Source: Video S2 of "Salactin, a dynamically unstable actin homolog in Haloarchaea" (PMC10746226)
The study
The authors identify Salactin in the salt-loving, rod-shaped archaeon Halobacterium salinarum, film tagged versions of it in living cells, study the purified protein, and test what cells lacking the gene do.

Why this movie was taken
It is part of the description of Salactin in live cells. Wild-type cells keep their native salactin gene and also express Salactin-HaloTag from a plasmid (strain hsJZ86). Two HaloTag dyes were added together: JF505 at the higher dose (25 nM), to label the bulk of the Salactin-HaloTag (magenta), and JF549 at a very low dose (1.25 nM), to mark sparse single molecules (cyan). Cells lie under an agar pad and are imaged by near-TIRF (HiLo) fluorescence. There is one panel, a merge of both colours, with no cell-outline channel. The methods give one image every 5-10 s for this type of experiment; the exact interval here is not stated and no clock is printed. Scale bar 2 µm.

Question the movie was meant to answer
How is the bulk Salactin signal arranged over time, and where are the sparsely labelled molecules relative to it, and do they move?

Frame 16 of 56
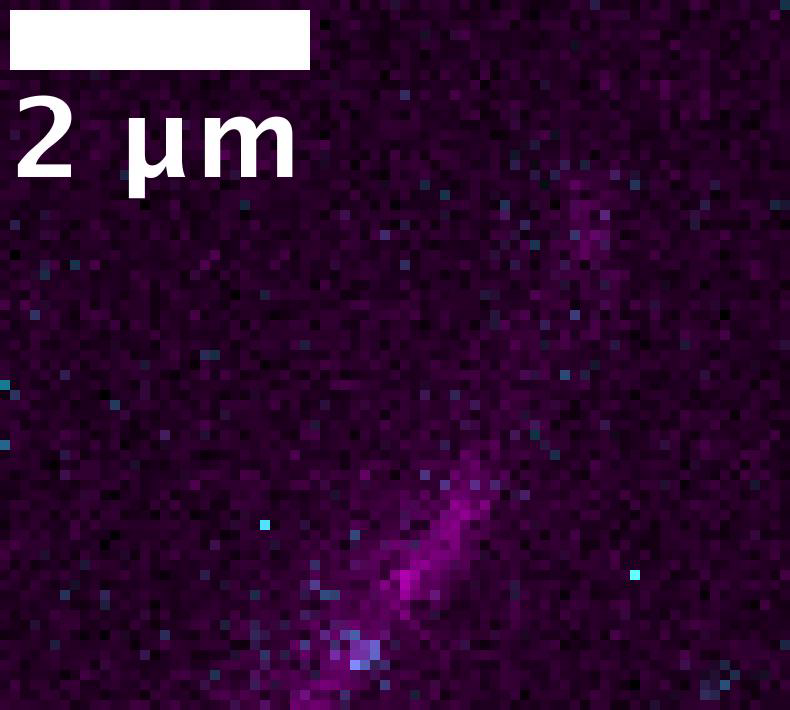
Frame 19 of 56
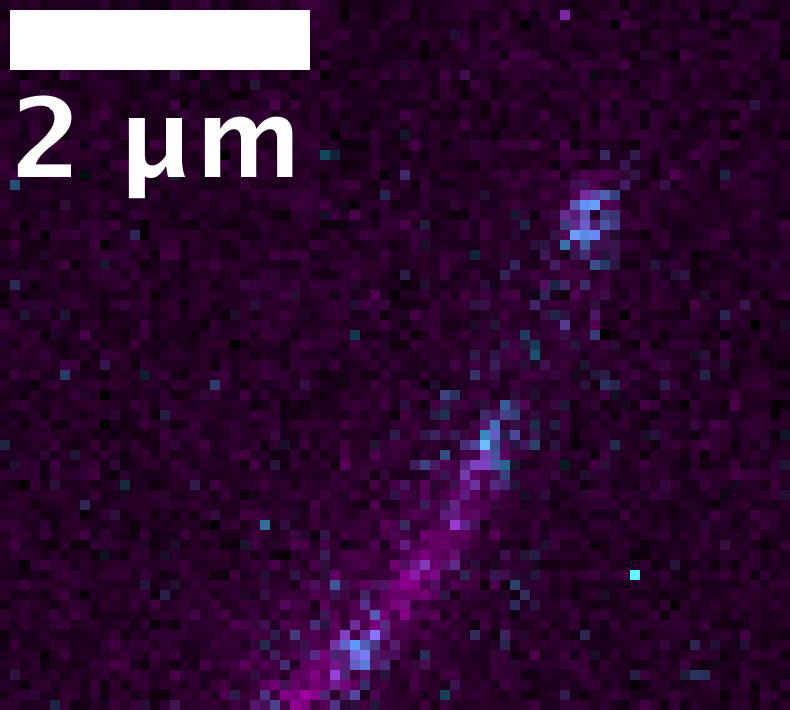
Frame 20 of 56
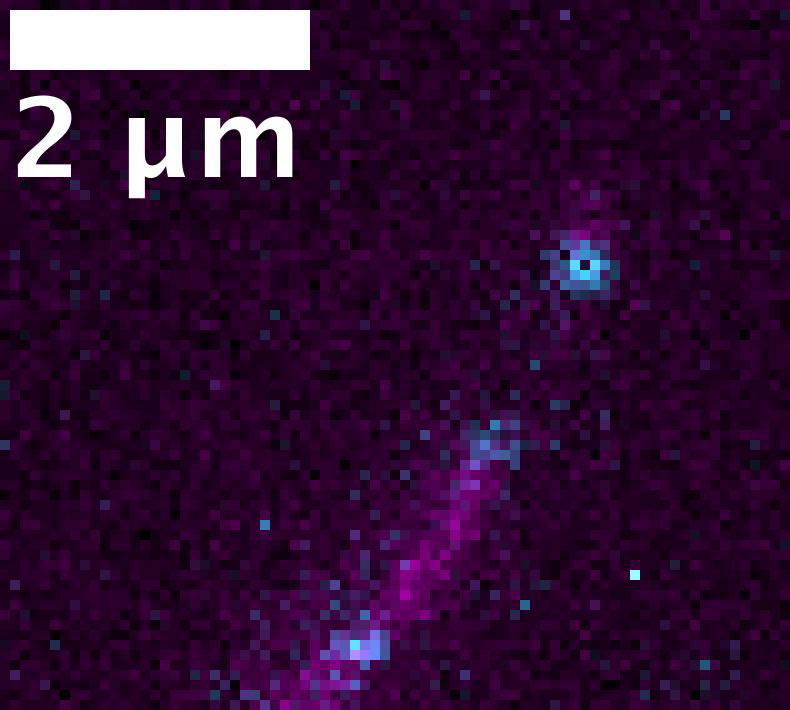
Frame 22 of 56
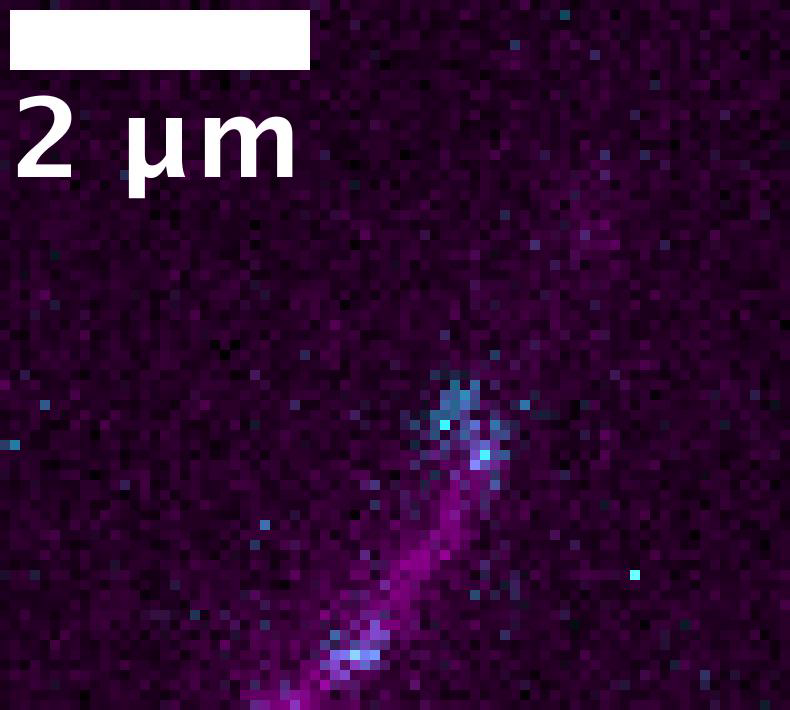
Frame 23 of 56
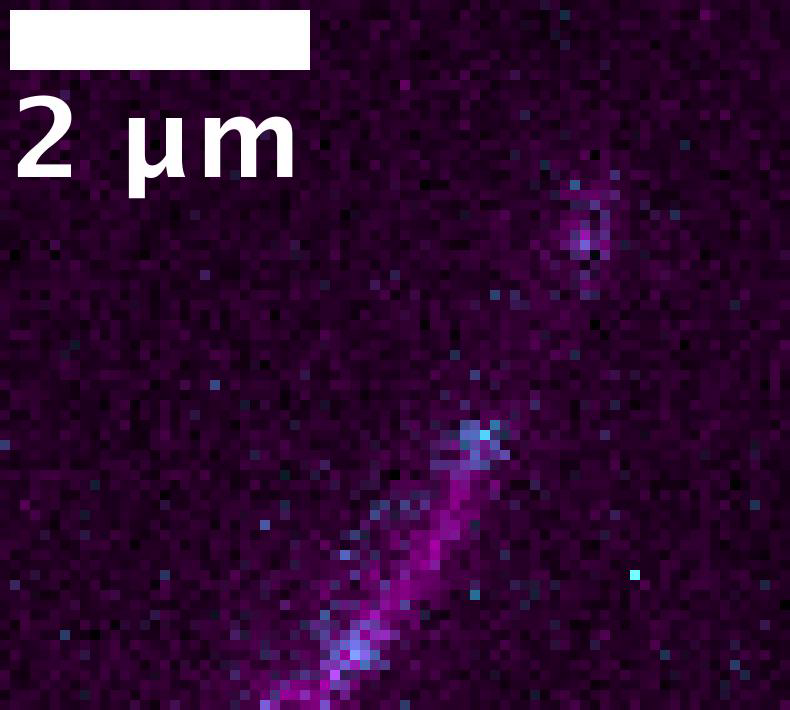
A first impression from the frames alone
The first collapse stops near the older JF549 mark and regrowth starts there, so lasting marks may lie at filament ends or a rescue site. Seen: the mark appears inside an existing bundle in frame 16. In frame 27 the polymer ahead of it is gone while the mark stays at full brightness, and by frames 29-34 bulk Salactin regrows past it. The other lasting streak mark is at the tip. Inference: in a staggered bundle the rear mark could be the end of a shorter filament, which would explain how label arrived far behind the leading tip, why loss stopped there and where regrowth began. A stable patch or side-bound cluster that halts disassembly is another reading. If so, lasting JF549 marks would not be random samples of the lattice. Only one partial collapse is seen, and its exact stopping point is uncertain by a few tenths of a micrometre.

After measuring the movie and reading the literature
Collapse stops well ahead of the older mark
In the one partial collapse of this archaeal actin streak, the surviving stump ended about half a micrometre beyond the older bright mark, so the mark did not stop the collapse; the likeliest reason for the stump is other, shorter filaments in the same streak, as the paper already suggests for such streaks.

Salactin streaks in Halobacterium grow from a pole and vanish abruptly. The first reader proposed that the first collapse stopped near an older JF549 mark and that regrowth began there, so the mark might be a filament end or rescue site. There is one cell, one partial collapse and one full collapse.

The link between the mark and the way the streak was built remains untested: forcing a hidden tip through the mark when it appears fits poorly, and no other opened movie has sparse labelling.

What is seen: the rear mark appears at frame 16, stays at 0.74 µm, survives the frame 27 collapse and disappears at frame 53. The surviving polymer ends at 1.3 µm in frames 27-28 (95% range 1.15-1.42), 0.4-0.7 µm ahead of the mark. The tip mark coincides with the bulk front in frames 19-25, so channel offset does not explain this. Regrowth proceeds from 1.3 µm. Bulk signal also falls behind the mark while the far pole focus is unchanged, and the one full collapse passes through the mark. Both events speak against the mark as a stop.

The likeliest cause, inferred, is staggered filaments in one streak. Before the collapse a rise in bulk signal moves forward. A forward step fits better (R2 0.40-0.48) than backward (0.29-0.37), simultaneous (0.18-0.35) or time-shifted versions, and it predicts a tip at 1.37-1.61 µm at frame 27, at or somewhat beyond the measured end. A small bulk step precedes the collapse there. The shorter filament would then have been uncovered, with the mark already inside it.

Evidence against is substantial. The step is only a third to a half of the remnant's signal, more is lost ahead than behind, the speed is poorly fixed, and the fitted hidden tip lies behind the mark when the mark appears. A true partial stop at 1.3 µm, unrelated to the mark, is not excluded. The mark also doubles in brightness, so it may not be one molecule.

In Video S6, one of four other movies opened, the frame 79 collapse halves the signal along the streak while the distal end keeps advancing, and frame 102 leaves a shorter stump. Videos S1 and S3 were inconclusive.

The paper plots this cell in Fig. 2D, with the end arrowhead ahead of the surviving mark, and suggests several filaments per streak from Fig. 2E. Microtubule rescue at labelled islands or crosslinkers differs. What is new is one measured gap; the finding is ordinary.

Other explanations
1) The mark is a stop, rescue site or stable patch (0.05). FOR: it survives within the remnant. AGAINST: remnant ends 0.4-0.7 µm ahead, signal is lost behind it, and the one full collapse passes through.
2) True partial depolymerisation, rescue or severing at 1.3 µm, unrelated to the mark, alone or with staggered filaments (0.25). FOR: loss ahead exceeds loss behind; the pre-collapse step is too small for the remnant. AGAINST: signal also falls behind 1.3 µm; a forward rise approaches that position beforehand.
3) The mark sits exactly at a filament end at collapse (0.03). AGAINST: bulk continues 0.4-0.7 µm beyond it in frames 27-28.
4) Focus or display artefact (0.02). AGAINST: pole focus and background steady; tip mark disappears with the bulk; no repeated frames; the frame 24 JF549 flash (G 2555 to 8850) leaves JF505 at 86-92, so no bleed-through.

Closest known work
Nearest: PMC10746226, the source (opened). Same: this cell in Fig. 2D, and the multi-filament explanation for Fig. 2E. Left as new: only the measured 0.4-0.7 µm gap between mark and remnant end, and a tentative forward-moving rise before collapse, in one cell.
PMC3578873 (opened, passages): crosslinked microtubule bundles shrink partially because crosslinkers block depolymerisation. Differs: a molecular stop is proposed there; none is shown here.
PMC3260198 (opened, passages): labelled GTP-analogue islands act as microtubule rescue sites. Differs: rescue lies at or in the island there; here the remnant ends away from the mark.
ParM multi-filament bundles (source refs 53-54): known only through the source; originals not opened.

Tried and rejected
- Hidden front forced through the mark at frame 16: poor fit, R2 0.22-0.30.
- Regrowth front extrapolated back to frame 16: 0.99 µm (0.80-1.24) for frames 28-46, 0.96-1.20 for other windows, not 0.74; growth slows, so this is a weak test.
- Random time shuffles as null were too lenient; replaced by circular shifts, position shuffles and a backward step.
- Lateral displacement of the remnant: under about 0.1 µm at collapse, so filaments not resolved.
- Simple two-filament intensity accounting does not balance.
- Bleed-through excluded; repeated frames none.
- Automated loss detection in Videos S1 and S3: events found, but remnants not separable from background.

